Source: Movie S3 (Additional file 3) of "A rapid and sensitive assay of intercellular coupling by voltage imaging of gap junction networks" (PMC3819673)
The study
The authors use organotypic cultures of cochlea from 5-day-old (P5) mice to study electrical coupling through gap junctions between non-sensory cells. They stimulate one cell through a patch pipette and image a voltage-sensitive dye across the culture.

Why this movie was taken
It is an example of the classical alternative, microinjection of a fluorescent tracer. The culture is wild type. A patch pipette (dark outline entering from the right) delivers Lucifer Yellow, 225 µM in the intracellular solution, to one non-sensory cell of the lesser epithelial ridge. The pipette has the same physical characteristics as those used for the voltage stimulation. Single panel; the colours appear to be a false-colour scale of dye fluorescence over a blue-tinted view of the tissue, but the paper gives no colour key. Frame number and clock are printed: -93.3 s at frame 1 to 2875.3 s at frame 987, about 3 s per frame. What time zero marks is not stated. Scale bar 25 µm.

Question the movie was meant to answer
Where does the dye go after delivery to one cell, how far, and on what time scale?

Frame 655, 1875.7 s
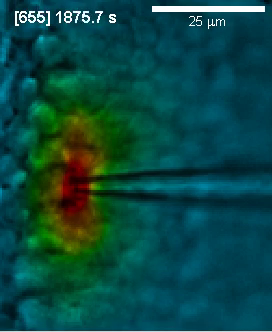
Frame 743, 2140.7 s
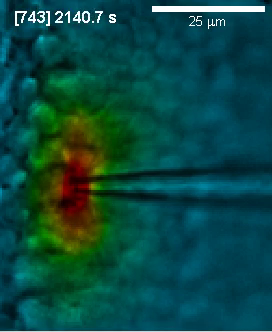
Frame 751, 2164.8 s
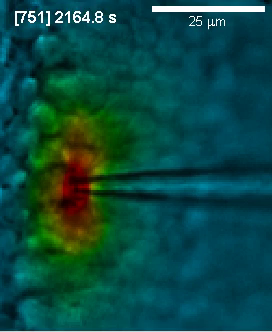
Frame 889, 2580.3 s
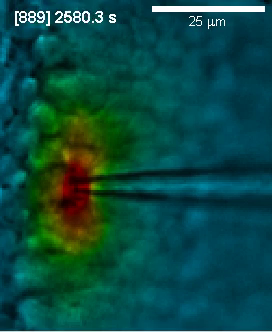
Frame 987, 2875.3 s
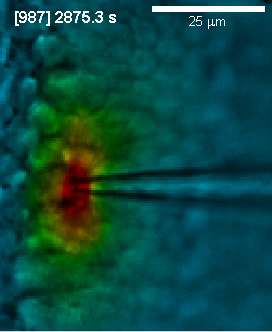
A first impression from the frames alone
The two flanks of one coupled network reverse at different times: the fast-loading side loses dye while the slow side still gains. Frames: the favoured flank peaks at about 1750-1850 s, then fades by roughly 8-10% of the display range by 2875 s. The opposite flank keeps rising until about 2600 s before slipping, and the faintest outer cells still gain. Knowledge: bleaching or lamp decline that affected the whole tissue equally should not let neighbouring cells rise while others fall. Inference: either pipette supply falls and each side follows with its own time constant, or junctions on one side run down first during long whole-cell recording. The zone at the top of the display draws back slightly on the favoured side while holding on the other, so a small tilt or movement of the tissue is a serious rival. Continued gain far out on the favoured flank fits poorly with a simple shift. The saturated patched cell hides the variable that would decide.

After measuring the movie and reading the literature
One dye-filled side fades before the other
In one recording from a dye-filled sheet of mouse inner-ear cells, most of the side that filled slightly faster faded after about 30 minutes while the opposite side still brightened slightly; whether supply, junctions or tissue movement caused this was not tested.

The cause cannot be tested here: there are no raw data, z-stacks or conductance records, and this is one injection in one movie. What follows is a confirmed pattern with an open explanation.

A patch pipette fills one non-sensory cell of a P5 mouse cochlear culture with Lucifer Yellow, and dye spreads to two flanks along the rounded-cell border. I converted hue to a monotone dye index. Between 1800 and 2550 s, 24 of 33 tiles on the upper near flank fell (8 flat, 1 up), while 23 of 24 on the lower near flank rose. At matched levels above 0.22 the two flanks changed with opposite sign. In example regions the upper flank peaked at 1779 s and lost 14% by 2860 s; the lower held or rose slowly to about 2600 s. Peak times overlap between flanks, and the balance was already shifting before the reversal. After 2550 s only 2 of 59 outer tiles still rose, against the reader's last detail, and 13 of 24 lower tiles were flat rather than falling.

Uniform bleaching or lamp decline alone cannot do this. A rigid shift does not suffice: the best one explains a third of the change, although separate regions all preferred a downward shift, while whole-area texture registration finds almost none. The DIC layer is one repeated image, so it cannot show movement. Defocus, tilt or deformation therefore remain serious; the lobes' texture moves slightly apart.

One falling source gets part of the way. A four-compartment network orders the peaks correctly, but predicts 2100 s for the lower side and doubles the error of models with a side-specific change. A weakening upper junction and extra upper loss fit equally well; a local optical change fits nearly as well. My first fit overstated the case against the source. The core's upper edge retreats while its right and lower edges do not, hinting at something local, but the core is saturated.

My weights, as judgement: falling net delivery with unequal lags 40%, focus or tissue change 35%, a true side-specific change 18%, the rest other. Junction rundown on one side is only part of the last, about 10%.

The source paper neither mentions nor plots the effect in the passages and six figures opened. The nearest paper, PMC2605248, shows progressive Lucifer Yellow spread in the same tissue; unequal spread by direction is known elsewhere. What is left is a change of side preference over time, in one recording, with an ordinary cause most likely.

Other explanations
1. Axial, tilt or non-rigid movement or defocus (about 35%); no z test possible. For: fluorescence texture drifts right 0.6-1.0 px by 2300-2840 s; upper lobe about -0.5 px and lower about +0.2 px in y; correlation falls to 0.72-0.86 in the two lobes. The DIC underlay is one repeated image (0.02 px shift at most; unstained block exactly unchanged in 485 of 493 frame pairs), so it cannot reveal motion. Against: lower-lobe contrast also drops about 10% without dimming.
2. Side-specific change: upper junctions run down, or upper cells leak or bleach more (about 18%). For: best fits (cost 0.0156 and 0.0155 against 0.0191). Against: extra parameters; the two are not separable; a strengthening lower link fitted as well in a less-converged run.
3. Rigid sideways shift as the whole cause (under 5%). Regression asks for 2.1 px down by 2586 s, and upper, lower and left regions each prefer 2.2-3.2 px down, which speaks for it; but it explains 34% of variance and leaves -0.029 of -0.047. Whole-area texture finds 0.03 px vertical at 2500 s and recovers an imposed 2 px shift; codec-held colour blocks could bias this to zero.
4. Uniform bleaching or lamp decline alone (under 5%): matched-level tiles change with opposite sign.
5. Display scaling or codec (under 5%): same argument. A local optical factor on the upper near flank still fits nearly as well (cost 0.0167) and belongs with rival 1.

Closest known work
Nearest: PMC2605248 (opened, passages): Lucifer Yellow injected into single cochlear supporting cells, recipient cells counted over minutes. Same tissue and tracer; counts rise with time, and no passage read reports one side falling while another gains.
PMC4173286 (opened, passages): model and data on patch-loaded dye in astrocyte networks; anisotropy and a barrier displace the dye. Static asymmetry, not late reversal.
PMC7987795 (opened, passages): review; tracer spread is often unequal by direction; no within-recording reversal in passages read.
PMC11415307 (opened, passages): Lucifer Yellow transfer in cell pairs; donor usually plateaus in minutes, sometimes not. Two compartments only.
PMC3158073 (opened, passages): calcein FRAP in cochlear cultures.
Left as new: only a time-dependent change of side preference in one recording, cause unknown. Nine searches of openly licensed papers; not a proof of absence.

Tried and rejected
Uniform bleaching or lamp loss. Rigid shift as whole cause, though part of the regression favoured it. Codec refresh. First compartment fit made a falling source look much worse (0.0121) than the converged fit (0.0072), so the source rival is not excluded. Underlay drift: shown to be an unchanging image, hence uninformative; an earlier correlation test was too weak to show this, since a 1 px shift gives 0.9925 and the late movie 0.9942. Continued outer gain after 2550 s: not confirmed.

